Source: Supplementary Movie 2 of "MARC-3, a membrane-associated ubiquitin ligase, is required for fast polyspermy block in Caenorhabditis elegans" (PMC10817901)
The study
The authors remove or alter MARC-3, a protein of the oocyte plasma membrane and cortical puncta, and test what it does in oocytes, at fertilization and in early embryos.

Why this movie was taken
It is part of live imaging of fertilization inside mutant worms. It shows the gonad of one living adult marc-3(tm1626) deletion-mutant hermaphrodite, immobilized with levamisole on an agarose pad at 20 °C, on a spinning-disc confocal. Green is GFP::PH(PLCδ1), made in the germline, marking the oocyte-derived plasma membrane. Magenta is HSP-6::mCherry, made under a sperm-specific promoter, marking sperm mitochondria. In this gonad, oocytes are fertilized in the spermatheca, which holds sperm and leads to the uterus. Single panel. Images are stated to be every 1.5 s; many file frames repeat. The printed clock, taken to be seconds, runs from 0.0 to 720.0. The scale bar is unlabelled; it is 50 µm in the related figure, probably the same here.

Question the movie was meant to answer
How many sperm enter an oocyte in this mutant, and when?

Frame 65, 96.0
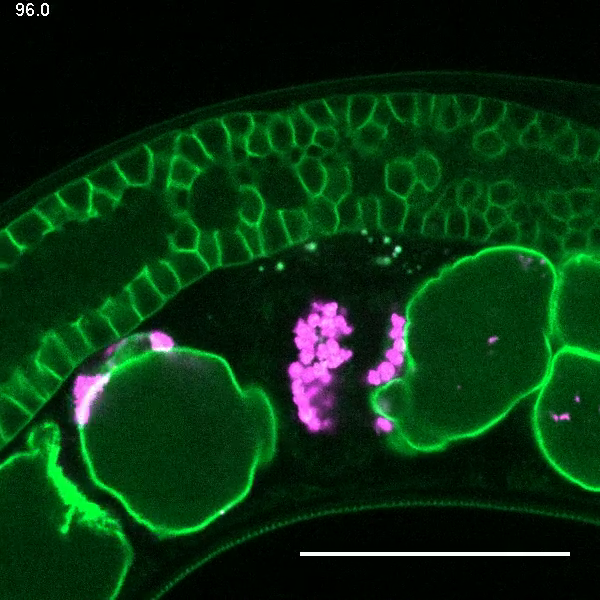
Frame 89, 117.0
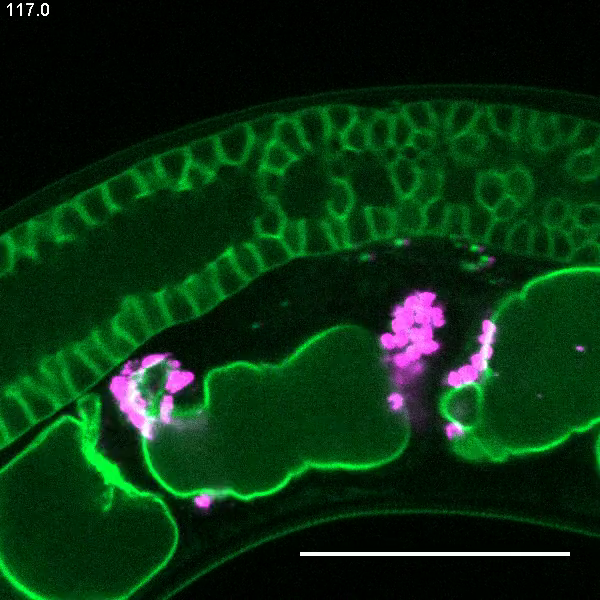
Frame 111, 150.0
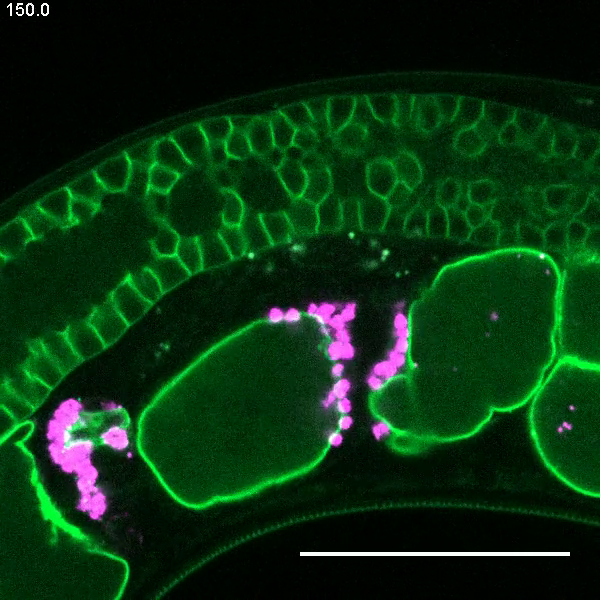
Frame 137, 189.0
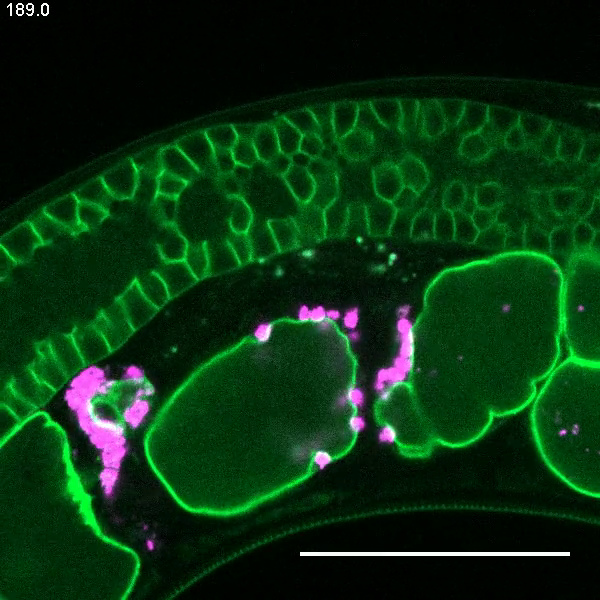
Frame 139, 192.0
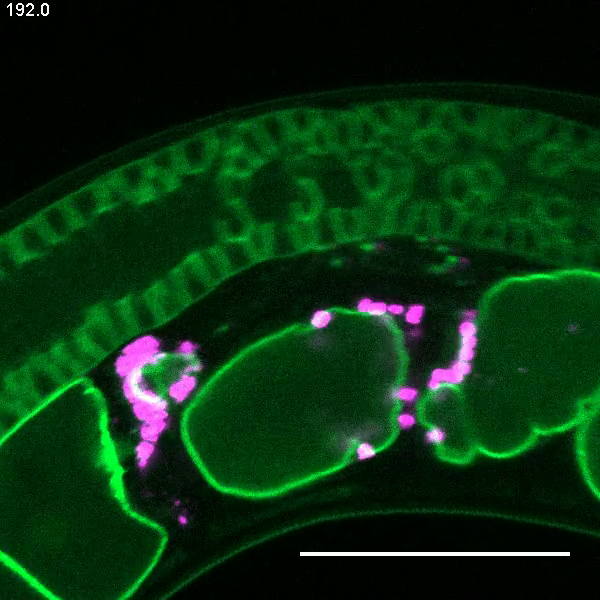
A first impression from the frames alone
Two sperm appear to enter at separate sites within about 30 s. Seen: two HSP-6::mCherry bodies marked by the authors at 108 s, about 9-10 µm apart, meet the front where the GFP::PH line is weak. By about 127-138 s each has a GFP::PH boundary on its outer side. Two grainy groups are later marked inside at 483 s. Known: C. elegans eggs normally admit one sperm. Inference: the block fails, or is too slow, in the first seconds, before one entry can shut down a site several micrometres away. The near simultaneity makes this a test of how fast a block must spread. The upper group was out of focus from about 138 to 300 s, so its identity is inferred.

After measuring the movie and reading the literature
Two sperm enter one mutant worm egg together
In the one egg followed here, from a worm lacking MARC-3, two sperm about 7 to 10 micrometres apart are both inside within about 21 seconds of touching it, which is the result the source paper already reports with this movie.

The tests that would settle cause could not be run: this egg has no sperm DNA or fusion marker, there is one focal plane, and no matched wild-type movie is supplied. What follows is one egg of one followed.

A C. elegans oocyte normally takes in one sperm as its leading end pushes into the sperm-filled spermatheca. In this marc-3 mutant, two sperm at that end go in almost together. Their mitochondria touch the egg front at 108 s, 7.2 µm apart, and are 9.4-10.2 µm apart by 126-135 s as the front spreads (50 µm bar assumed). The first reader's 9-10 µm fits only the later time.

The lower body is compact at 108 s, lobed by 112.5 s and inside the outline by 117-120 s. The upper is already dim and grainy at 108 s. I then asked on which side of each body the egg membrane lies. It is on the outer side of the upper body in 7 of 7 frames and of the lower in 8 of 11; in the other three no membrane line was resolved. Three sperm that stayed outside gave the opposite side in 17 of 17 body-frames. Magenta bleed proved larger than I first assumed, but on pixels of similar magenta it does not account for the upper-body line. Both sperm are thus inside within about 21 s of contact; true fusion times cannot be read.

The upper group is then out of focus until about 320 s. From 324 s two granule groups lie under the same end, 7-8.5 µm apart. That they are the same two sperm is inferred. The authors' fixed zygotes show extra sperm pronuclei in 15 of 50 mutants and 0 of 56 wild types. No other supplied movie can repeat the event; in the egg-3 movie the second marked sperm comes about 238 s later.

This is the source paper's main result. Fig. 6B arrows this same egg, and the text gives six intervals of 0-12 s and 9 bispermic zygotes of 38. The figure axis says contact where the text says entry, so the published seconds are best read as contacts.

The first reader's inference, a block too slow to spread, is untested. Two entries at nearly zero interval fit a gate that failed before fusion at least as well; the authors' model allows a step before fertilization, though it draws the block about 12 s after it. The nearest paper opened is the source itself; only the site spacing, from one egg in one plane, is new.

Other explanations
1. One sperm with mitochondria split into two groups: about 3%. For: no DNA marker in this egg. Against: two bodies 7 µm apart at contact each get membrane on their outer side.
2. The upper body stayed outside and a third sperm made the later upper group: about 6%. For: dim, lost from about 140 to 320 s. Against: outer-side membrane in 7/7 frames, opposite to the 17/17 outside controls.
Mechanisms, all untested in this movie:
3. A block that spreads too slowly from the first entry (first reader): about 25%. For: the calcium burst at the entry site lasts about 5 s and the wave peaks near 60 s in C. elegans. Against: two of the authors' six intervals are 0 s, which leaves nothing to spread.
4. A gate set in the oocyte before fusion fails: about 50%. For: the authors' legend puts the MARC-3 step possibly before fertilization. Against: the same figure draws the fast block at about 12 s after fertilization, and no direct test.
5. Both, or another cause: about 25%. Egg fragmentation was found not to correlate with polyspermy (4/14 against 9/38).

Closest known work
Nearest: PMC10817901 (source, opened): same egg, same claim; left as new is only the 7-10 µm spacing, in one egg. PMC10655868 (opened, passages): local calcium burst, then wave; extra late waves after egg-3 RNAi, not near-simultaneous entries. PMC13042291 (opened, passages): egg-1 egg-2 deletion, 26% polyspermy by DAPI, no seconds-scale timing. PMC11288632 (opened by keyword with nothing useful; its abstract, a check, says maternal ataxin-2 keeps paternal DNA and mitochondria together): supports one mitochondrial group per sperm. PMC7900825 (abstract only): live fertilization with fusion-defective sperm.

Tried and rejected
Freeze artefact: only arrow holds repeat. Stage jumps: registered to the gonad. Magenta bleed: measured on free sperm and found larger than first assumed, so the side-of-membrane test was rerun with outside controls. That test failed for the lower body in 3 of 11 frames. Automatic blob listing was too noisy in the crowd. Continuous tracking of the upper group through about 140-320 s failed, out of plane. Wild-type comparison: no movie supplied.

